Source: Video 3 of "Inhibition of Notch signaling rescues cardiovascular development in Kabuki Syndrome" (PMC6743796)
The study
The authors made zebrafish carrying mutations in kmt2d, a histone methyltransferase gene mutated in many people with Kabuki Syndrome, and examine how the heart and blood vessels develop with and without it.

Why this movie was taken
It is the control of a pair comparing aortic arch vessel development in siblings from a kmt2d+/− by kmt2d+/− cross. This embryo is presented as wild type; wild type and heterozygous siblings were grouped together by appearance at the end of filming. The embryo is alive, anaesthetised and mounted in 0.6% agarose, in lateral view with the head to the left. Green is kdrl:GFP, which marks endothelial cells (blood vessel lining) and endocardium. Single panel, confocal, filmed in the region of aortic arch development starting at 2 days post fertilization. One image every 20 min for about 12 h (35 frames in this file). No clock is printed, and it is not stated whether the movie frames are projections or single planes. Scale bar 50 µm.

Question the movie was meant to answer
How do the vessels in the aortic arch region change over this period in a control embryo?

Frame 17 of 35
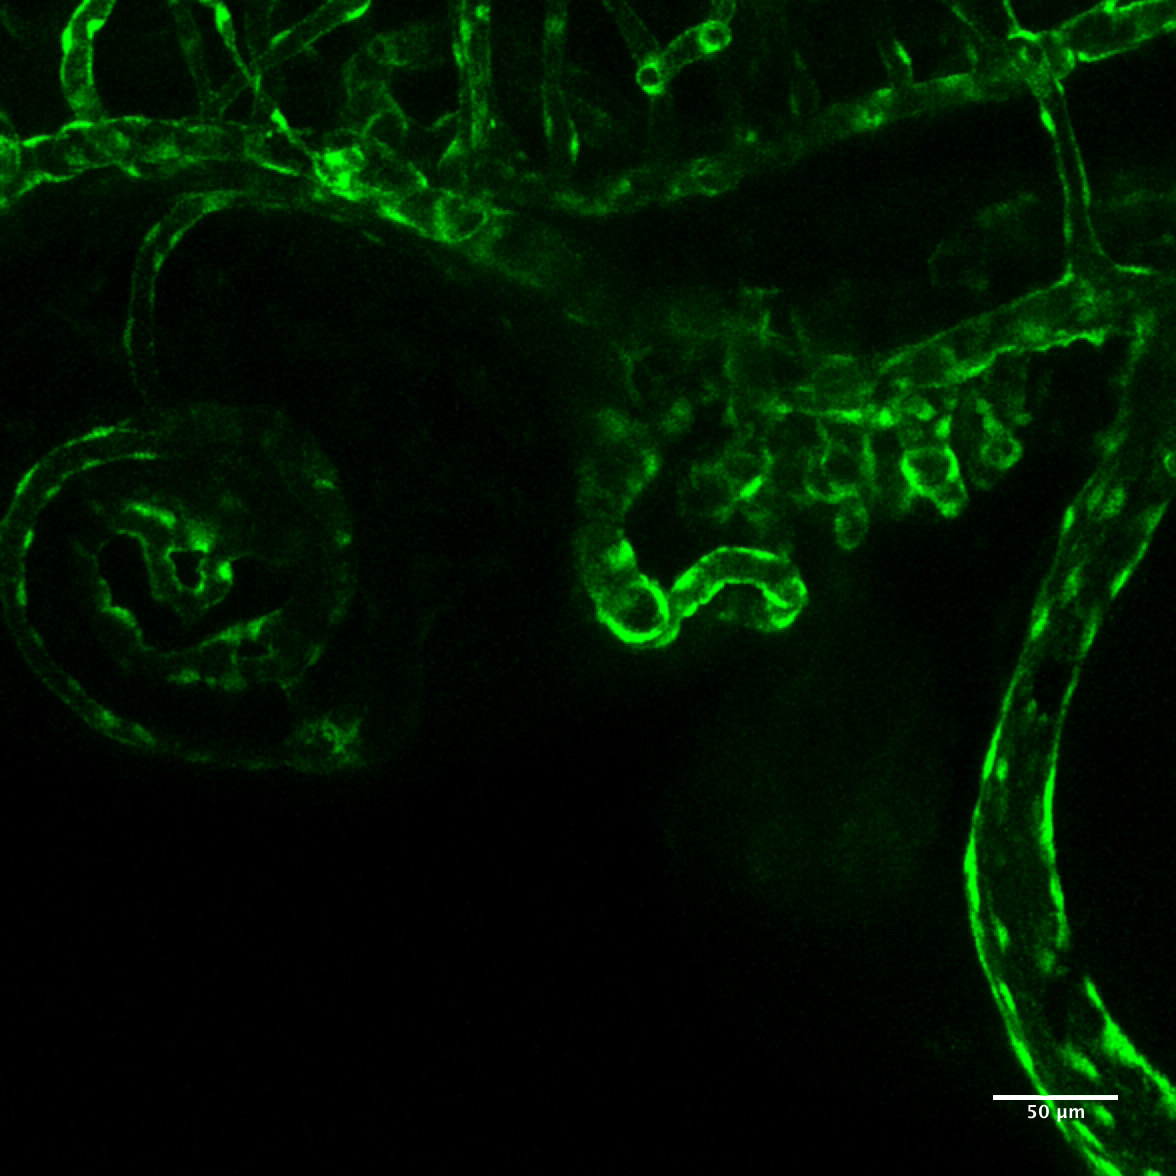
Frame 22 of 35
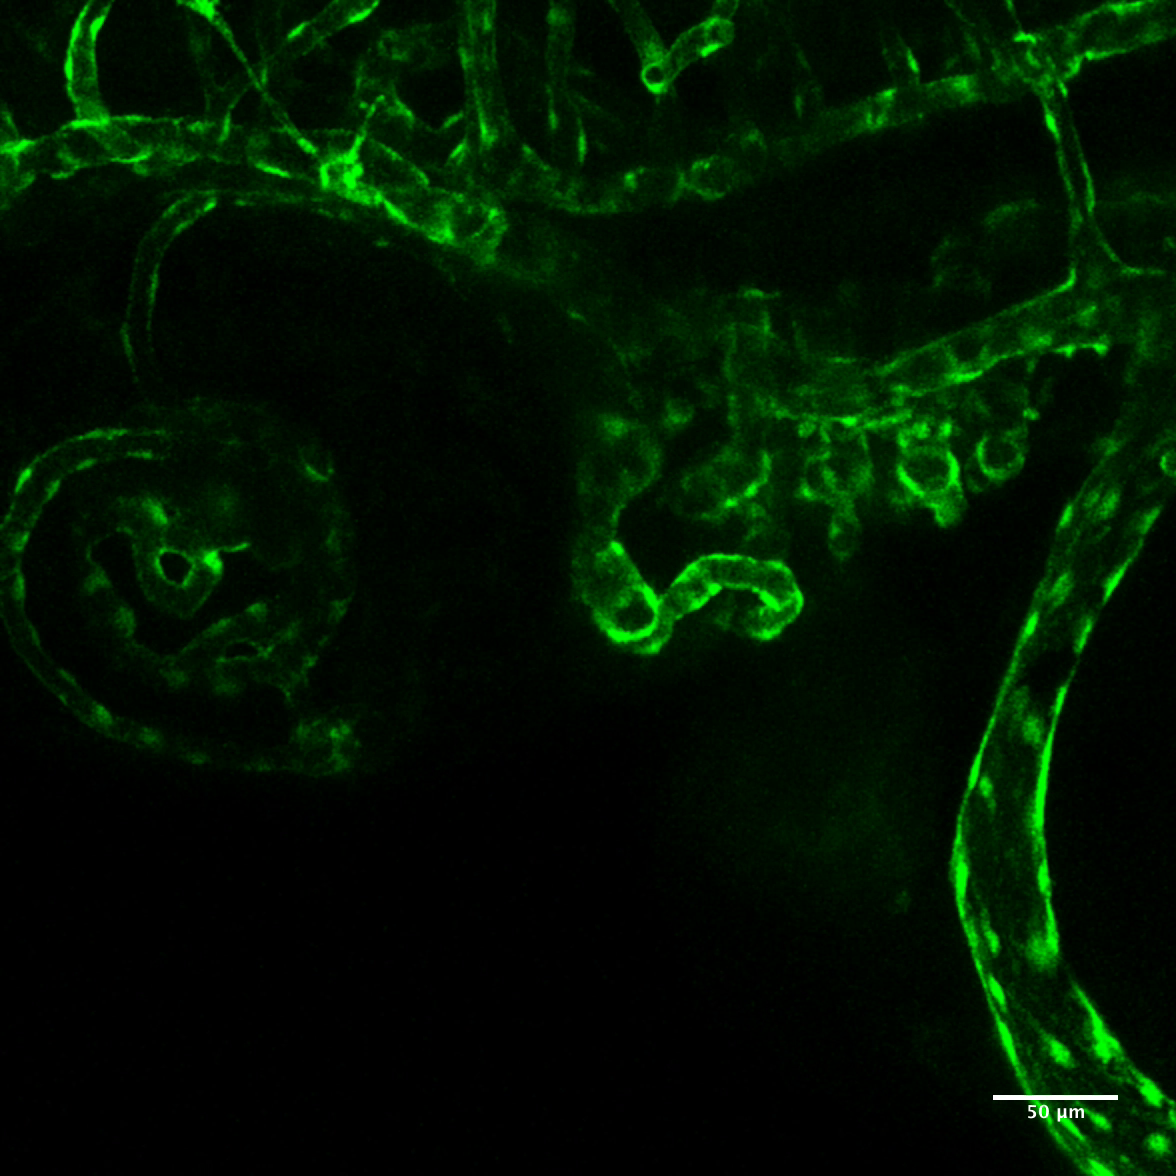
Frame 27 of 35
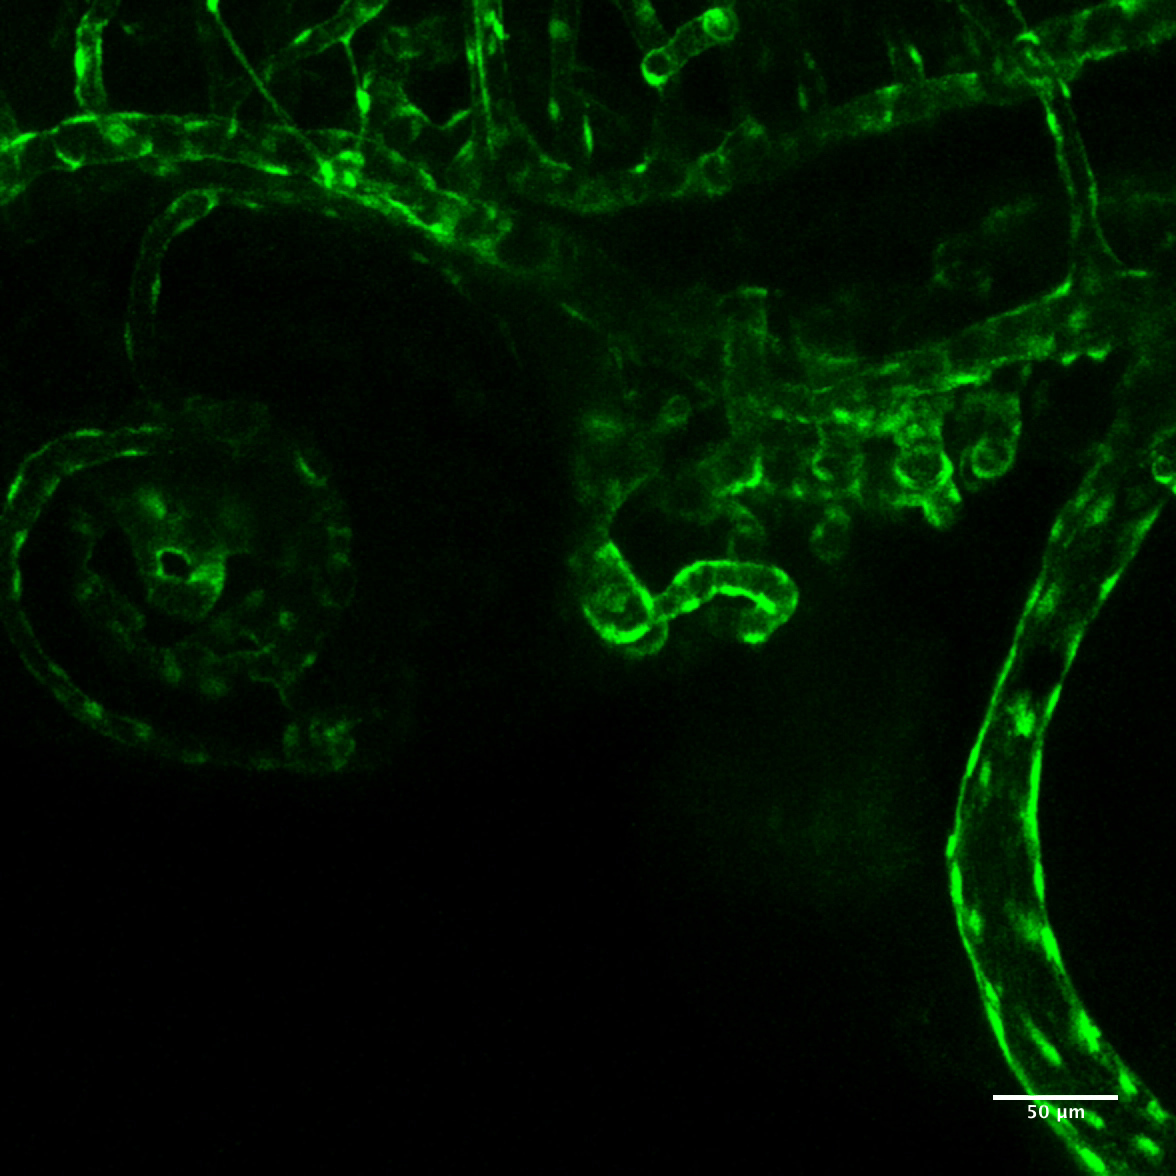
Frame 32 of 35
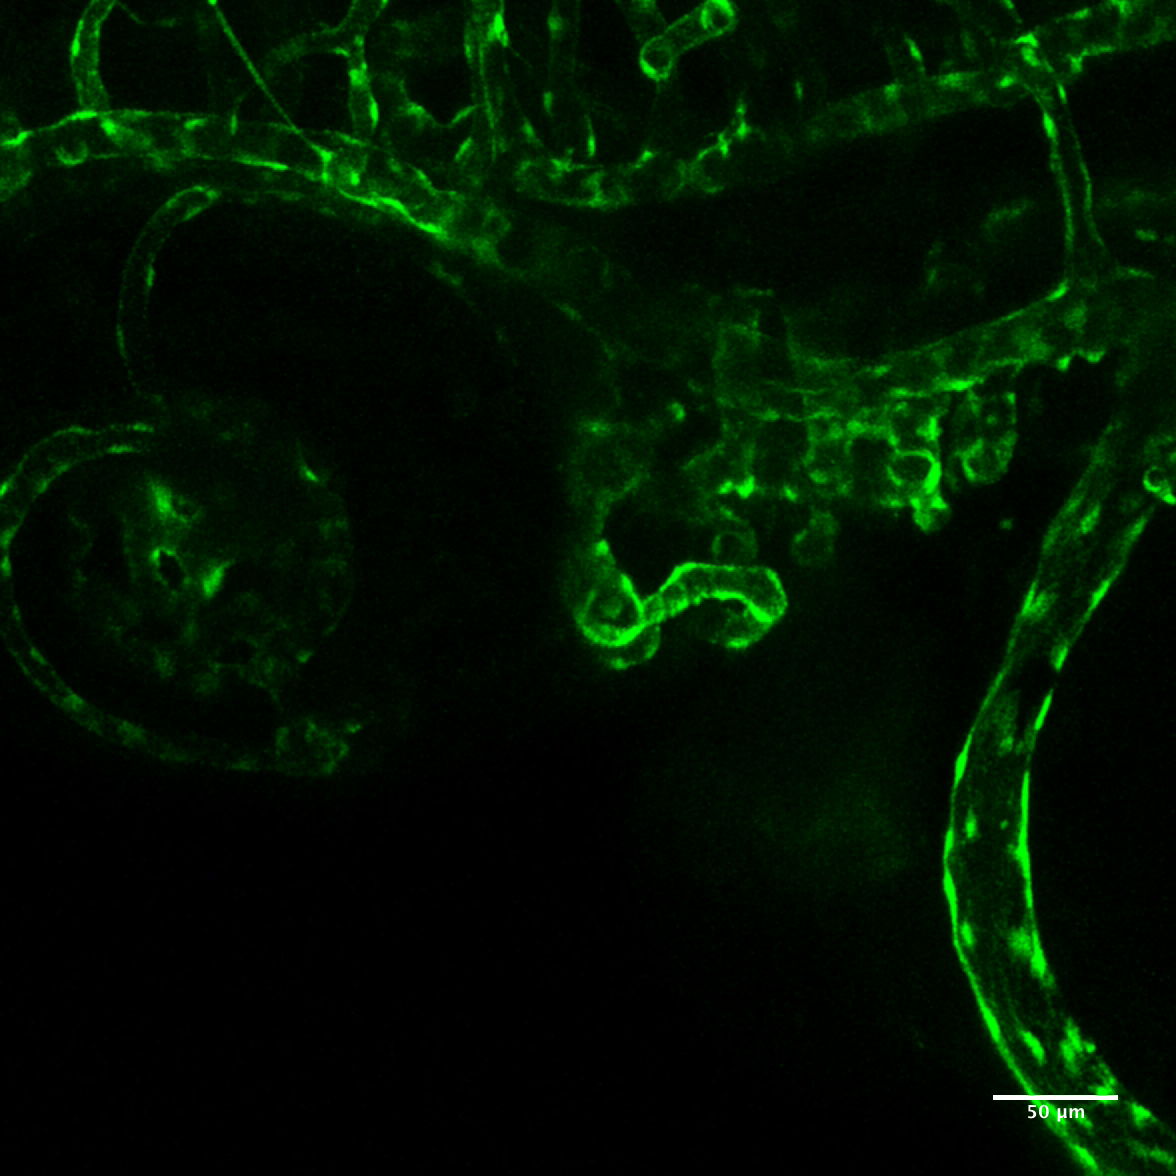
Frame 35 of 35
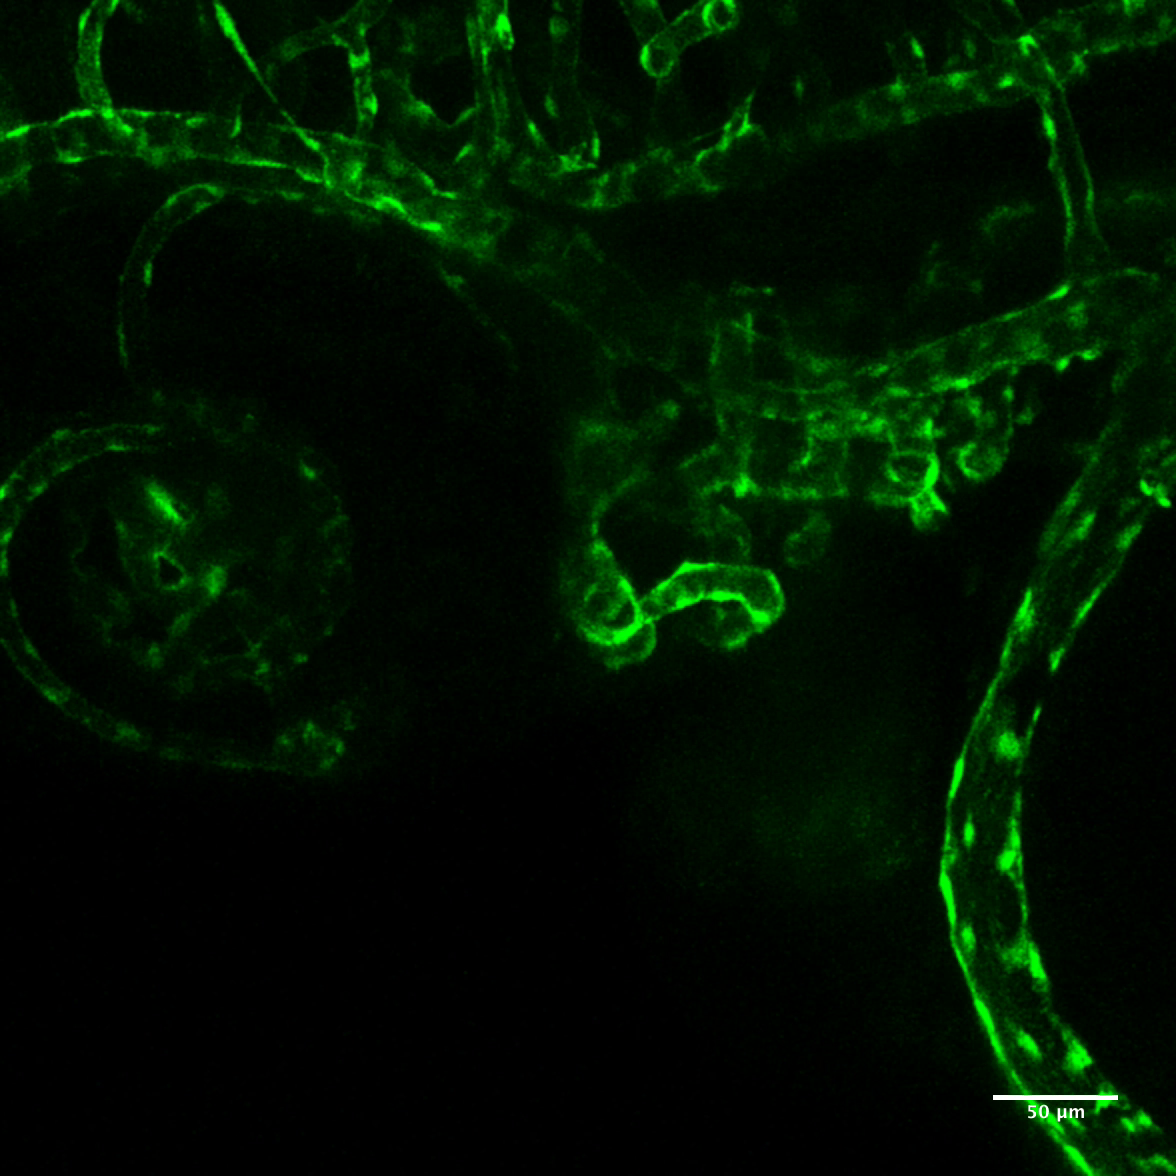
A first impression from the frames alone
The late linking strand may be a superficial pharyngeal network, not the midline ventral aorta. Seen: a broken strand between arch corners fills in until dark rectangular spaces are framed on all sides. It lies about as sharply in view as the lateral parts of the arches. The row also hangs from a vessel that runs into the common cardinal vein. Established: the ventral aorta lies near the midline. Inference: the strand may be a lateral cross-connection or venous plexus overlying the arches, which would mean that some of the 'arch buds' are not purely arterial. This alternative to the ventral aorta reading matters for scoring arches in mutants.

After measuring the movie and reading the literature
Late strand bridging young gill-arch vessels in fish
In one normal-looking zebrafish embryo, a thin bright line between the first two visible gill-artery sprouts gets stronger late in the film and reaches faintly towards the third, but the flattened images cannot show whether it is a surface mesh, the paired ventral aorta, or overlapping walls.

What decides this question, the depth of the strand, its blood flow and its arterial or venous identity, cannot be tested here: the published stills of this one-colour movie are maximum projections. Repeat was tested and mostly failed: a straight bridging strand appears in this embryo and in none of three other control time-lapses; one of the three (S5) shows a related mesh.

What is seen: young gill-arch arteries hang in a row, and a thin line joins the bases of the foremost sprouts. Between the first two, its contrast over neighbouring rows rises from 7-28 (frames 18-25) to 22-45 (frames 26-35), against 3-9 higher in the same gap. It strengthens rather than appears: the same index was already 9-25 in frames 8-17. Towards the third sprout it reads 7-24 late, but its brightness does not rise and the darkest column does not fill. So one window closes, the other only partly. A control column touching a sprout wall reached 32, so the index alone cannot separate strand from wall.

The first reader proposed a superficial lateral network instead of a midline ventral aorta. Sharpness does not settle this: a dim lobe wall below the line is as narrow as the line. Position helps a little. The line crosses at mid-height with dim lobes beneath. S5, at day 3, has a lumenised mesh with free tips at a similar level, and S11 shows arch stems forking into loops. Against this, S7 shows no bridge by eye at day 2, and the S11 loops mostly belong to single arches.

The venous idea is weaker. A vessel joining the common cardinal vein overlies the row, but in S5 its lower edge runs well above the mesh and arch stems pass dorsally beyond it. The midline premise is also unsafe: published tracing shows cells between arch clusters becoming ventral aorta, and cites bilateral ventral aortae (PMC7847271).

The paper shows the strand in Fig 5A'' without comment; its cartoon leaves the front spurs unjoined, and its legend mentions secondary sprouting at day 3. For this embryo I judge an arterial side-sprout mesh about 40% likely, paired ventral aorta 25%, overlap without connection 25%, venous plexus 10%. The original stack, with arterial and venous reporters and followed blood cells, would decide. This is an unresolved anatomical ambiguity in one embryo, of low to modest interest.

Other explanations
1. Developing paired ventral aorta, about 25%. For: PMC7847271 shows by photoconversion that cells between clusters 4 and 5 form ventral aorta, and cites reports of bilateral ventral aortae from merging arch ends; so a link between clusters is expected and need not be midline. Against: dim lobes lie below the strand, and no tie to the outflow tract is visible. Not tested by depth.
2. Overlapping walls or processes without a connection, about 25% (raised). For: maximum projections; Fig 5C' draws the front spurs apart; a sprout wall alone gives a ridge index up to 32; no straight strand in 3 other controls. Against: in the first gap the line is straight and exceeds the control band in all of frames 26-35.
3. Superficial venous plexus or vein edge (the first reader's venous variant), about 10%. For: a large vessel joining the common cardinal vein overlies the row, and its lower edge draws thin lines across the arches. Against: in S5 that edge lies well above the mesh and arch stems continue dorsally past it, so 'hanging from the vein' is at least partly projection there. Calling it the primary head sinus is my inference; no venous marker.

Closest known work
Nearest paper opened: PMC7847271 (passages): nkx2.5-positive clusters give arch arteries; cells between clusters give the connecting ventral aorta. Same: tissue linking arch bases, same region, overlapping age. Different: lineage data, no mid-height strand described in the passages read. Left as new: only a live view, in one embryo, of a mid-height line with lobes below it; whether it is a separate vessel is untested. PMC5338034 and PMC10114070 (passages): arches 3-6 in mutants; no such strand in the passages returned. Not opened: Anderson 2008, PMC2483962 (unavailable; known here by title and citation only); PMC12927525, gill endothelium preprint (search result only).

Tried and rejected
Whole-region registration gave large jumpy shifts early; replaced by frame-to-frame registration. Minimum and maximum gap brightness mixed strand with sprout wall; replaced by a ridge index with control bands. One control column was itself contaminated by a wall and is reported as such. Line width as a depth cue failed. S5 gap profiles were multi-peaked and drifting, so S5 is judged by eye; S7 and S11 are by eye only, no ridge index was run there. Searches on pharyngeal veins, facial lymphatics and gill vessels found nothing closer.

